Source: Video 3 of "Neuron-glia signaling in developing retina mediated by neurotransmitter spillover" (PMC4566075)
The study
The authors use two-photon imaging of isolated whole-mount retinas from mouse pups, with recordings from retinal ganglion cells and drugs, to ask whether and how Müller glia respond to transmitters released by neurons before eye opening.

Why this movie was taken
It belongs to tests in which candidate transmitters are puffed onto the tissue. The retina is from a postnatal day 9 GLAST-CreER::GCaMP3 mouse, in which Müller cells express the calcium sensor GCaMP3 (green, brighter when calcium rises). The paper's related images are XY planes of the inner plexiform layer, where Müller cell stalks and lateral processes are seen. Two panels: left, puffs of ACSF (the extracellular solution, as control); right, puffs of 1 mM L-glutamate. Each is a series of 100 ms applications from a pipette; white spots appear when a puff is given. The paper's imaging was at 0.74 or 1.7 frames per second; which applies here is not stated, and no clock is printed. Scale bars 20 µm.

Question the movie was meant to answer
Does calcium in Müller cells change when L-glutamate or control solution is applied, and if so where and when?

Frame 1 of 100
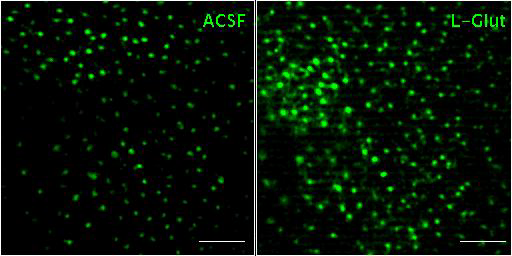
Müller glia span the retina radially, so this plane through the inner plexiform layer should cut each cell's stalk crosswise: every bright dot is probably one stalk, and the fainter haze between dots is its fine lateral processes, which reach among the synapses of bipolar, amacrine and ganglion cells. Müller cells clear glutamate with transporters such as GLAST, whose promoter here directs GCaMP3 to them. In other work, glia also raise calcium through transmitter receptors, either by release from internal stores or by entry across the membrane. Postnatal day 9, before eye opening, is close to the handover from cholinergic waves (to about day 10) to waves driven by bipolar-cell glutamate (days 10-14; PMC4861735). The puffs mimic such release, while ACSF controls for pressure and flow; a glutamate response could be direct or relayed through excited neurons.

No puff marker is visible yet, so I take this as the starting state. In the control field, the stalks are discrete and mostly dim, with little signal between them. In the glutamate field, one group of neighbouring stalks and the processes between them is already brighter than the surrounding cells. That may be locally raised calcium, spontaneous or left from earlier glutamate, but uneven GCaMP3 expression or tissue depth would look the same; only change over time can separate these.

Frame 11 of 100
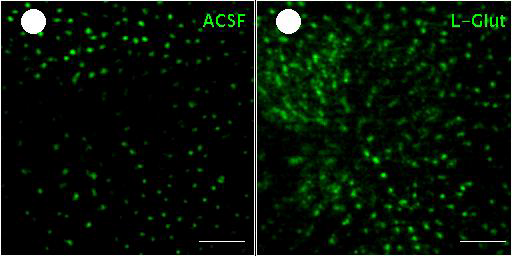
The glutamate puff has just arrived, and its first visible effect is probably mechanical: from frame 10 the jet pushes the Müller stalks outward from a point just off the bright group, toward the field centre. Stalks shift by roughly 1 µm, and up to 2-3 µm in places. Stalks that were round and sharp become smeared streaks, partly because successive frames appear to blend, and the brightest group dims, the opposite of a calcium rise. Below that group, the processes between stalks look hazier and brighter; this could be an early calcium response, but displaced tissue would look the same. The control stalks move only about a third as far and dim somewhat, so the two jets did not disturb the tissue equally.

Before the puff, the bright group held steady, so uneven expression or depth now seems likelier than a passing calcium wave, though sustained high calcium remains possible. Within it, a ring about 4 µm wide brightened around one spot and faded before the puff, perhaps a spontaneous local calcium rise in one cell's processes. A glutamate response must outlast the movement.

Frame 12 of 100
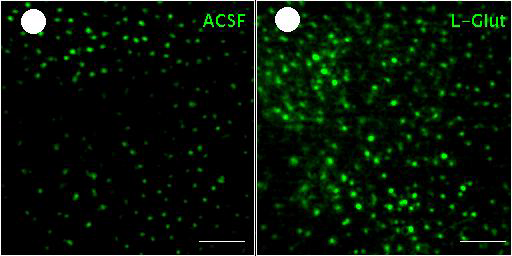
The Müller glia have probably begun a calcium rise in their stalks as the jet's push relaxes. In the glutamate field, many smeared streaks have become round cross-sections again, and a scattered subset now shines more brightly than its neighbours. Some of these lie well outside the originally bright group, where stalks were faint a frame ago. Springing back upright concentrates each stalk's GCaMP3 into a smaller spot, so part of this gain is mechanical, but realignment alone would not obviously favour isolated cells. Control stalks do not brighten; they are about a quarter dimmer than before the puff, probably because the push has moved them relative to the imaging plane. That argues against a response to pressure alone, although the control jet moved its tissue less.

The haze below the bright group has partly resolved into separate stalks, so much of it was probably displaced tissue. The scatter suggests that cells differ in sensitivity or GCaMP3 level rather than share one spreading wave. Direct glutamate sensing and relay through excited neurons both remain possible; if calcium is rising, these stalks should stay bright after the tissue is still, then fade.

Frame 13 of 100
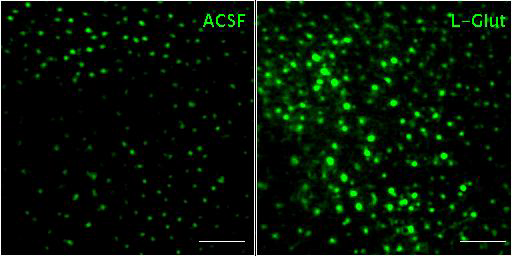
Calcium is now probably rising in many Müller stalks of the glutamate field. Stalks that were already round and in place a frame ago brighten further without moving, including several far from the originally bright group, which springing back upright explains poorly. Control stalks stay at their lowered level after their puff, strengthening the case that glutamate matters. Some realignment continues, since streaks in and around the bright group are still sharpening into separate stalks, so gains there are mixed. The brightest stalks look wider probably because their signal saturates, not because they swell.

The gain is uneven: some stalks brighten strongly while close neighbours barely change, as expected if cells respond individually. The haze between stalks thins below the bright group as the smear resolves, but in the group and at the field centre it stays slightly above its pre-puff level. A small rise in the lateral processes is therefore possible, although displaced tissue has not fully settled. A build-up continuing after the puff could reflect store release, relay through neurons or glutamate still diffusing in; this timing cannot separate them.

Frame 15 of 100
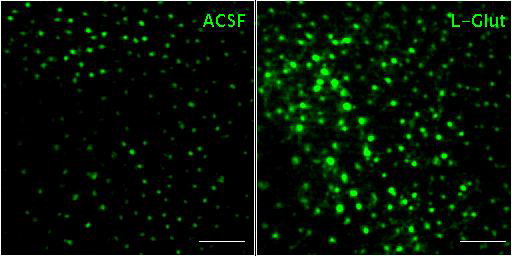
Müller cells in the glutamate field reach their strongest combined signal at frame 14 and are now out of step: calcium is probably already falling in some stalks while still high in others. Several isolated stalks away from the originally bright group, among the strongest responders two frames ago, fade in place while staying round. Meanwhile, stalks within that group and along its edge toward the field centre brighten or hold, some only now standing out. Opposite changes in nearly stationary cells are hard to explain by the jet's recoil alone, though a slow residual tilt could still contribute. Control stalks remain at their lowered level.

The early fading suggests brief transients, with calcium pumped out or back into stores as glutamate is diluted and taken up. The later risers may have met glutamate later, or respond more slowly, but the difference between sides is small here and early and late stalks are intermingled. The outward push suggests the jet was aimed just off the group's edge, which alone does not show how glutamate spread. The haze between stalks fades along with the early responders.

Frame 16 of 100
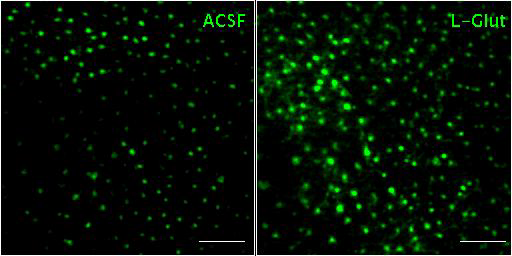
Calcium is now probably falling across most responding Müller cells in the glutamate field, including several near the field centre that were still bright or climbing a frame ago. Their stalks dim and narrow while staying round and almost in place, so clearance of calcium explains this better than further recoil. A slight focus shift could add to it, but the dimming is uneven: a few stalks in and beside the originally bright group hold their brightness. Those cells may be recovering later, or their signal may still be saturated and hide a decline. Control stalks stay essentially unchanged from a frame ago.

The late responders therefore seem delayed rather than lastingly active. Pumps in the plasma membrane and store membranes probably remove calcium as glutamate disperses and transporters take it up; GCaMP3 itself lags, so calcium may be lower than the signal suggests. The haze between stalks dims with them and is now below its pre-puff level in the group and at the field centre. Falling calcium in lateral processes could contribute, but a fall below the starting level suggests that some tissue has also left the imaging plane.

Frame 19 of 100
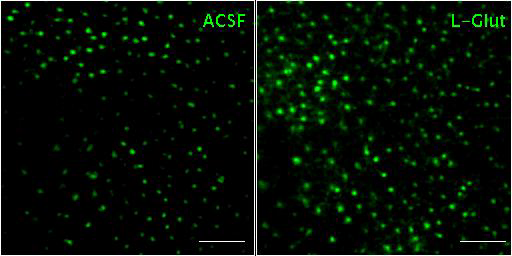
The responding Müller cells have mostly brought calcium back down. Recovery is fast at first, with broad dimming of glutamate-field stalks within one frame, then slows until the field barely changes. Stalks bordering the bright group and near the field centre lose the most, though they stay round and in place. Pumps slowing as calcium nears rest would give this curve, as would GCaMP3 releasing calcium with a lag. If each movie frame is one imaging frame, the whole episode took roughly 5-11 s.

The field settles below its starting level: the originally bright group is now at about 60% of its pre-puff signal, and stalks elsewhere are also dimmer. Control stalks have lost about a fifth since their own puff, and tissue in both fields stays slightly displaced, so a lasting shift in depth probably explains much of the loss. A fall in resting calcium or bleaching could add to it. The group still stands out, which fits uneven expression or depth, although earlier raised calcium is not excluded.

The isolated stalk below the group goes the other way, climbing well above its pre-puff level; it may be moving into the plane or responding late.

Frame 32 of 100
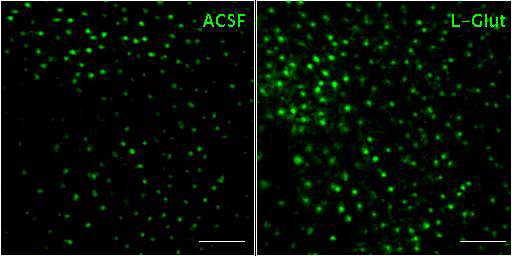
The Müller cells in the glutamate field are holding a resting state between puffs, with calcium influx and removal probably back in balance. Across these 13 frames (about 8-18 s if each is one imaging frame), the same stalks keep their positions and nearly the same brightness. The field regains only a little signal and remains well below its level before the puff, as does the control field, so the tissue probably settles only partly back into the imaging plane. The glutamate response was therefore brief: calcium neither rebounds nor oscillates, and no wave spreads to neighbouring cells.

The originally bright group still outshines its surroundings at about two thirds of its starting signal. Stable differences in GCaMP3 level or depth are likely, though higher resting calcium before the puff is not excluded. The isolated stalk below it declines slowly from its late peak but stays bright. No strong spontaneous transient stands out in the glutamate field, but retinal waves at this age are typically a minute or so apart, so this quiet says little about wave-driven signalling. It does give a steady baseline for the next puff.

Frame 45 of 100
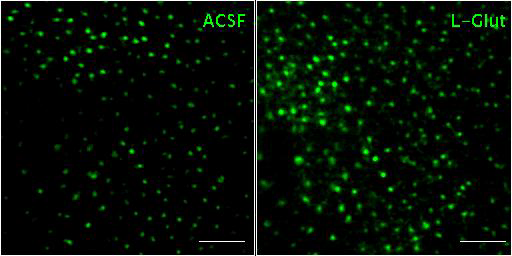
Single Müller cells now probably produce brief calcium transients of their own, in both fields and with no puff marker visible. In the glutamate field, about 18 µm below the isolated bright stalk, a modest stalk brightens sharply between frames 40 and 41, peaks at 42-43 as a patch about 5 µm long, and has lost most of that gain by now. If each movie frame is one imaging frame, it took roughly 4-10 s, similar to the puff response. A short stalk-and-process patch at the field's edge swells more slowly, from about frame 33 to a peak near 41, and is fading.

In the control field, two stalks about 5 µm apart flare together at frames 35-37 and are dim again by 39, while stalks around them stay unchanged. Such activity therefore does not depend on applied glutamate.

Neighbours neither move nor brighten, so tissue shift is a poor explanation. Spontaneous transients unlinked to waves also occur in other mouse retinas at this stage (PMC8806189). Release from internal stores or a small local burst of neuronal transmitter could cause them; a retinal wave would probably engage more cells. The baseline is therefore not silent, so one brightening stalk after a later puff could be coincidence, whereas many together would not.

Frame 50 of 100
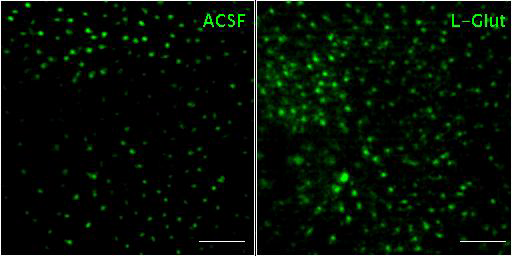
A second Müller cell in the glutamate field has probably started its own calcium transient. Its stalk, about 20 µm from the isolated bright one and a different cell from the last spontaneous responder, is steady until frame 48, brightens at 49 and by now is among the brightest in the field, filling a patch about 4 µm wide. Its rise starts while its neighbours are still sharp and unchanged, so tissue movement is unlikely to have triggered it, though movement may now exaggerate the patch.

In this last frame the other glutamate-field stalks dim and blur, and the haze between them grows, especially in the originally bright group. That resembles the jet's first mechanical push, and some control stalks distort slightly too, so both may be receiving the next puff, although no marker is visible. The added haze is therefore not yet evidence of calcium in lateral processes. Because this cell began rising beforehand, its brightness should not be counted as a response to glutamate.

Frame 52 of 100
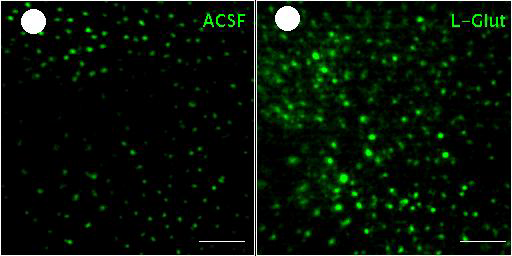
The Müller cells respond to a second glutamate puff in the same order as the first: displacement, then a probable calcium rise in a scattered subset. As the puff marker appears, stalks are again pushed outward from the same point just off the bright group and smear into streaks. One frame later (about 0.6-1.4 s, if each is one imaging frame) many are round again. Several near the field centre, and two roughly 45 µm from the group, now shine well above their level before the smear, while close neighbours stay dim. Much of the bright group is still hazy and dimmer than before, so recoil does not simply brighten everything. Control stalks again do not brighten, but dim by about a fifth, and their tissue moves only about a third as far.

The repeat makes coincident spontaneous transients unlikely and shows the cells can respond again after recovery. The speed fits direct receptor activation or a fast neuronal relay. The already active stalk stays bright, but its rise preceded the marker. Haze between stalks is well above its level before the puff, but with stalks still smeared it cannot yet be assigned to lateral processes.

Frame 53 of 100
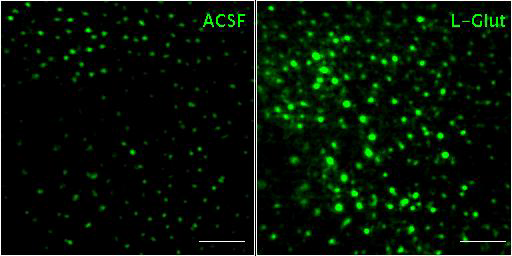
Calcium is probably still climbing in the Müller cells of the glutamate field, and more of them have joined than a frame ago. Stalks that were already round and in place, including several at the field centre and two in the upper part of the bright group, brighten and look wider, probably because their signal nears saturation. Recoil explains these gains poorly. Others sharpen from haze into bright spots, especially within and beside the bright group, so they combine realignment with any calcium rise.

As after the first puff, the signal keeps building once the main push has passed, while control stalks stay at their lowered level. That repeatability favours a glutamate-triggered response, though it could still be direct or relayed through neurons. Recruitment remains uneven: bright stalks sit beside dim ones, without an evident travelling front. The haze below the group thins as stalks realign, but in the group and at the field centre it remains nearly twice its level before the puff. That may include calcium rising in lateral processes, although optical spread from bright stalks and residual smear also contribute.

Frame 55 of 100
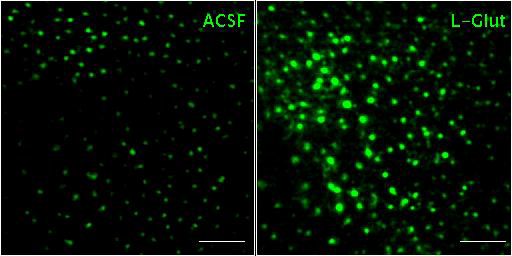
The Müller cells in the glutamate field pass their combined peak at frame 54 and again fall out of step, with calcium probably falling in some stalks while it climbs or holds in others. Stalks on the side of the field away from the originally bright group, and one at the field centre, dim over two frames while staying round and in place. Stalks within the group and along its near edge brighten or hold, and a few stand out only now. Below the group, one strong stalk fades while another about 7 µm away brightens. Such opposite changes fit separate calcium transients, although a slight tilt could exaggerate them.

The first puff gave only a weak version of this pattern between sides, but individual stalks tend to keep their own timing: early responders then are mostly early again now. Lasting differences in cell sensitivity or clearance could explain this, as could a repeatable pattern of glutamate arrival or recoil. Control stalks stay at their lowered level. The haze between stalks, with the smear now gone, is still about 1.4 times its level before the puff in the group and at the centre. Lateral processes therefore probably share the rise.

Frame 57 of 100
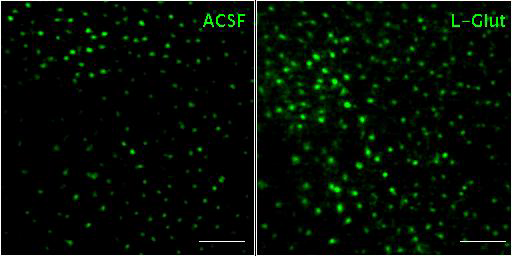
Calcium is now probably falling across nearly all responding Müller cells in the glutamate field, including the late risers. Stalks in the originally bright group and along its near edge dim and narrow over two successive frames (about 1-3 s, if each is one imaging frame) while staying round and in place, so clearance explains this better than recoil. A small focus change could add to the fall, but the loss is uneven: one stalk at the group's edge and the isolated stalk below it remain comparatively bright. Control stalks hold their lowered level.

The decline follows the puff by about as many frames as the first time, so the cells show no obvious slowing of recovery. Probably glutamate is dispersing and being taken up while pumps export calcium or return it to stores.

The haze between stalks falls in step with them across the group, below it and at the field centre, even several micrometres from any distinct stalk. Falling calcium in lateral processes would explain this; optical spread alone seems unlikely that far out, since comparably bright control stalks cast almost no haze. Tissue shifting out of the plane may still add to it.

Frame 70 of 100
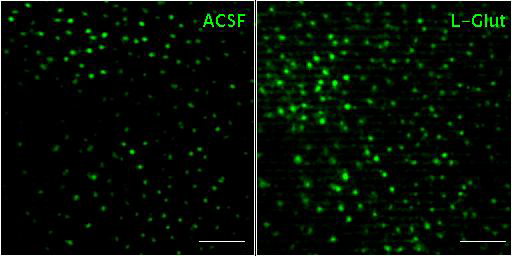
The responding Müller cells finish recovering, then single cells probably produce brief calcium transients of their own. Stalks at the near edge of the bright group and by the field centre dim sharply by frame 59, repeating the fast-then-slow recovery after the first puff. The whole field again settles below its level before the puff, then regains part of that from about frame 66, as if tissue slowly returned toward the imaging plane.

With no puff marker visible, a faint stalk between the bright group and the isolated bright stalk's neighbours brightens by frame 66 and is dim again by 68. A second, about 15 µm away, flares by 68 into a patch 4-5 µm wide and is already fading now. This second cell is the one that fired just before the second puff, so some Müller cells are repeatedly active. Their surroundings stay in place, making tissue shift unlikely. The sequence could suggest a signal passing between them, but a stalk lying nearby stays dim, so independent store release or local neuronal transmitter is equally plausible.

Control stalks mostly stay steady, apart from one faint stalk that brightens weakly near frame 66. The row-aligned texture between stalks now is an imaging effect, not evidence of calcium in lateral processes.

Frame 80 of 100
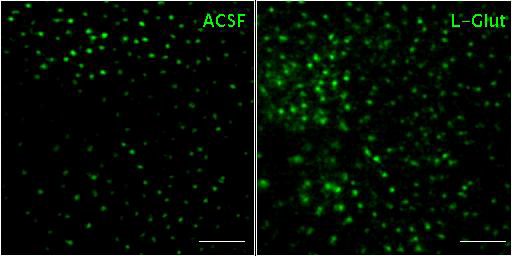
The Müller cell that had flared near frame 68 clears its calcium: its stalk shrinks and dims over successive frames and is faint by frame 75, while its neighbours stay put and none visibly takes up the signal. That weakens the idea of a transient passing from cell to cell. The isolated bright stalk dims modestly over these frames, so calcium or a slight depth change may contribute to its brightness besides stable GCaMP3 level.

At frames 77-79, still before any push, the stalk that fired alone around frames 41-45 brightens again, more weakly, and a stalk at the field's outer edge begins to gain. The same few cells below the bright group therefore seem prone to repeated spontaneous activity.

In this last frame the tissue is probably being pushed by a third puff, though no marker is visible. Stalks throughout the glutamate field dim and smear, haze grows in the originally bright group, and the isolated stalk stretches sideways, as at the second puff's onset. A pair of patches below it broadens, but displacement could cause that. Some control stalks dim or distort slightly, consistent with a smaller push there. A glutamate response must still emerge as the stalks realign; the new haze does not show calcium in lateral processes.

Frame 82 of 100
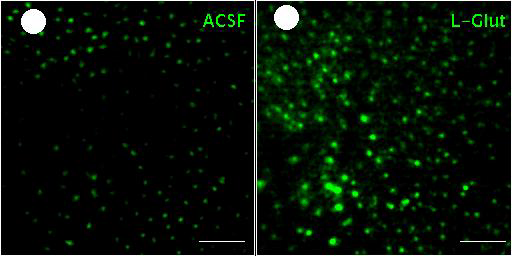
The Müller cells in the glutamate field are probably raising calcium for a third time, again after a mechanical push. Stalks stay dim and smeared as the puff marker appears. One frame later many are round again, and a scattered subset, including stalks at the field centre, well below the originally bright group and toward the far side, shines well above its level before the smear. Much of the bright group remains hazy and gains little, so recoil alone does not brighten everything, although it contributes wherever stalks are still sharpening.

A pair of adjoining stalks below the group brightens while most others are still smeared, then merges into one patch about 7 µm long. These cells may respond sooner or may have begun spontaneously.

Control stalks shift less and dim by more than a third without any clear brightening, so movement there produces no similar signal. Three puffs with the same sequence strengthen the link to glutamate, but direct sensing and neuronal relay remain unseparated. Haze between stalks has about doubled since before the push, but with tissue still smeared this does not yet show a rise in lateral processes.

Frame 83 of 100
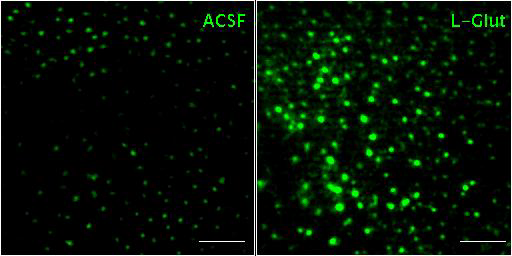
Calcium is probably still building in the Müller cells of the glutamate field, and recruitment now reaches into the originally bright group. Several stalks at the field centre and toward the far side were already round and in place a frame ago and brighten further, which recoil explains poorly. Within the group, stalks emerge from haze as strong, separate spots, so realignment and calcium are mixed there. The adjoining pair below the group and the bright stalks near the field's lower edge mostly hold, either because their rise came earlier or because their signal is saturated.

In the control field, one modest stalk brightens as it becomes rounder while its close neighbour dims; settling tissue explains this better than a calcium response, and most other stalks barely change from their lowered level. This third build-up after the push again favours glutamate as the trigger, without separating direct sensing from neuronal relay. Haze thins only below the group; within it and at the field centre it stays about twice its level before the puff even as stalks sharpen. That is consistent with lateral processes sharing the rise, though some smear remains.

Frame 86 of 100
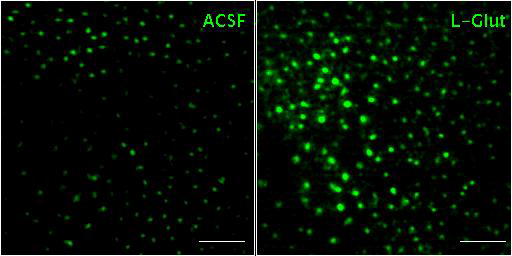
Calcium in the Müller cells of the glutamate field peaks at staggered times and is now probably falling in most responders. The adjoining pair below the originally bright group fades first, already dimmer by frame 84 and separating into two stalks again. Stalks near the field's lower edge and toward the far side follow. Stalks within the group and at the field centre gain or hold through 84-85, then dim and narrow by 86 while staying round and in place, which favours calcium clearance over recoil. One stalk on the group's near edge climbs later and remains bright.

Earlier fading away from the group than within it is clear after the second and third puffs but was weak after the first. Individual stalks keep their relative timing moderately well from puff to puff, though glutamate delivery, cell sensitivity and repeated recoil could each set it. Control stalks show no general rise.

Haze between stalks falls with them but is still above its level before the puff, so lateral processes probably follow the same time course. An angular patch about 5 µm from that late riser sharpens and brightens with it. This could be a lateral process sharing the rise, but a neighbouring stalk tilting into the plane would look the same.

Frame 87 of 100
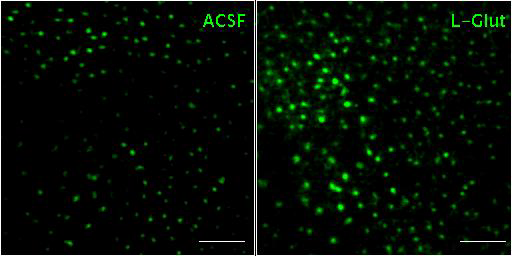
Müller cells across the glutamate field are probably clearing calcium together now, in the fast phase of recovery. Within one frame (about 0.6–1.4 s, if each is one imaging frame) stalks in the originally bright group, at the field centre and toward the far side dim and narrow in place. The strongest losses include two stalks just below the group, while a close neighbour holds its signal. That unevenness favours separate clearance in each cell over a uniform focus change, though a small one could contribute. Control stalks stay flat.

The late riser on the group's near edge remains among the brightest, perhaps still near saturation, while the angular patch beside it already dims. That mismatch neither confirms nor excludes a shared process: a thin process could clear calcium faster than its stalk, and a separate tilted stalk could fade independently. One elongated patch lower in the field holds or gains slightly, so recovery is not fully synchronous. The broad decline again follows the puff by about five frames, without obvious slowing over three puffs.

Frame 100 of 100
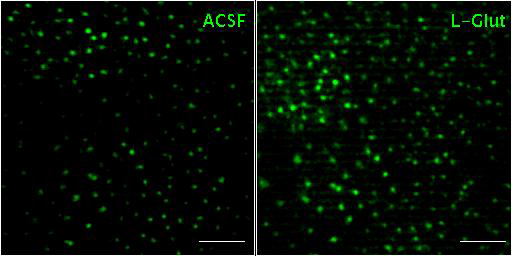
The Müller cells in the glutamate field finish recovering from the third puff, mostly by frame 89. The late riser at the near edge of the bright group dims sharply, and the angular patch beside it has almost vanished. One stalk below the group stays bright until about frame 93 and fades by 96. It is the same cell that fired before the second puff and near frame 68, so its long signal is probably a further transient of its own rather than slow clearance.

With no puff marker visible, other cells then probably follow. A stalk at the field's outer edge, below the group, brightens by 91 and holds through 96. Another, about 19 µm away, flares by 96, and one of the former adjoining pair rises by 97; all have dimmed by 100. Surrounding stalks stay in place and mostly do not join, favouring independent local activity over a travelling wave. One control stalk also flares alone at frames 87-90, so such events need no applied glutamate.

Both fields end well below their starting brightness, with most of the loss stepping down at each puff, probably from displacement. Overall, brief calcium rises repeatedly follow glutamate but not ACSF. The lateral processes probably share them, since haze between stalks rose and fell too. The final row-aligned texture is an imaging effect.

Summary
Müller glia span the retina, and their stalks cross this inner plexiform layer plane as dots. GCaMP3 in them reports calcium, which other work shows can rise through transmitter receptors by store release or membrane entry. Three puffs reached the tissue, near frames 10-12, 50-52 and 80-82. In the glutamate field each first pushed the stalks outward from a point just off the bright group. As they realigned, a scattered subset brightened, probably from rising calcium, and the combined signal peaked at frames 14, 54 and 84. Stalks then fell out of step, and most dimmed by frames 16-19, 57-59 and 86-89, presumably as pumps cleared calcium and transporters removed glutamate. If each movie frame is one imaging frame, each episode lasted roughly 5-14 s. Haze between stalks rose and fell too. ACSF-field stalks moved about a third as far or somewhat more and dimmed, without a general rise. Both fields settled at a lower brightness after each puff, probably because tissue stayed displaced, then regained part. Between puffs single cells fired on their own in the glutamate field (frames 40-46, 49-54, 65-75, 77-79, 88-100) and occasionally in the ACSF field (35-37, 87-90).

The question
The movie answers partly. Calcium probably rises in many Müller stalks after each glutamate puff, starting within one or two frames of the push and mostly fading within about eight. About a quarter of stalks reach at least 1.5 times their level before the puff, against 3-6% in ACSF. The best evidence is stalks that brighten or fade while round and in place (frames 13-16, 53-57, 83-87). Responders are scattered through the originally bright group, the field centre and beyond. Onset and size remain uncertain because displacement overlaps them, successive frames appear blended, and the ACSF jet moved its tissue less, so it controls imperfectly for pressure. Lateral processes probably share the response: after the second and third puffs haze stood about 1.5 times above its earlier level even micrometres from stalks, then fell. Residual displacement prevents certainty, but locally applied glutamate does raise calcium in both stalks and lateral processes in other work (PMC8806189). Direct sensing cannot be separated from neuronal relay.

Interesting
1. Individual stalks tended to keep their early or late timing from puff to puff. Later fading in the bright group than on the far side was clear after the second and third puffs but not the first. Cells may differ lastingly in receptors or clearance, but glutamate delivery or repeated recoil could set the order. Confidence in the repeatability is moderate; its cause is unknown. Test: move the pipette, include a dye in it, or uncage glutamate uniformly.

2. Single stalks brightened without a puff marker while neighbours stayed still, and a few cells below the bright group did so repeatedly; one stood out before the second puff, near frame 68 and again after the third. ACSF-field cells did it too, so applied glutamate is not required. This could be store release or local neuronal transmitter. I am fairly confident these are calcium transients. Test: longer recordings with glutamate receptor blockers, tetrodotoxin or store depletion, alongside ganglion cell recordings.

3. Strong responders sat beside stalks that barely changed, with no evident spread. Müller cells may respond individually, though GCaMP3 level, depth and saturation also differ; confidence is moderate. Test: volumetric imaging with a calcium-insensitive reference marker at lower gain, which would also correct for displacement and the stepwise loss of signal, then repeating puffs with neuronal transmission blocked.

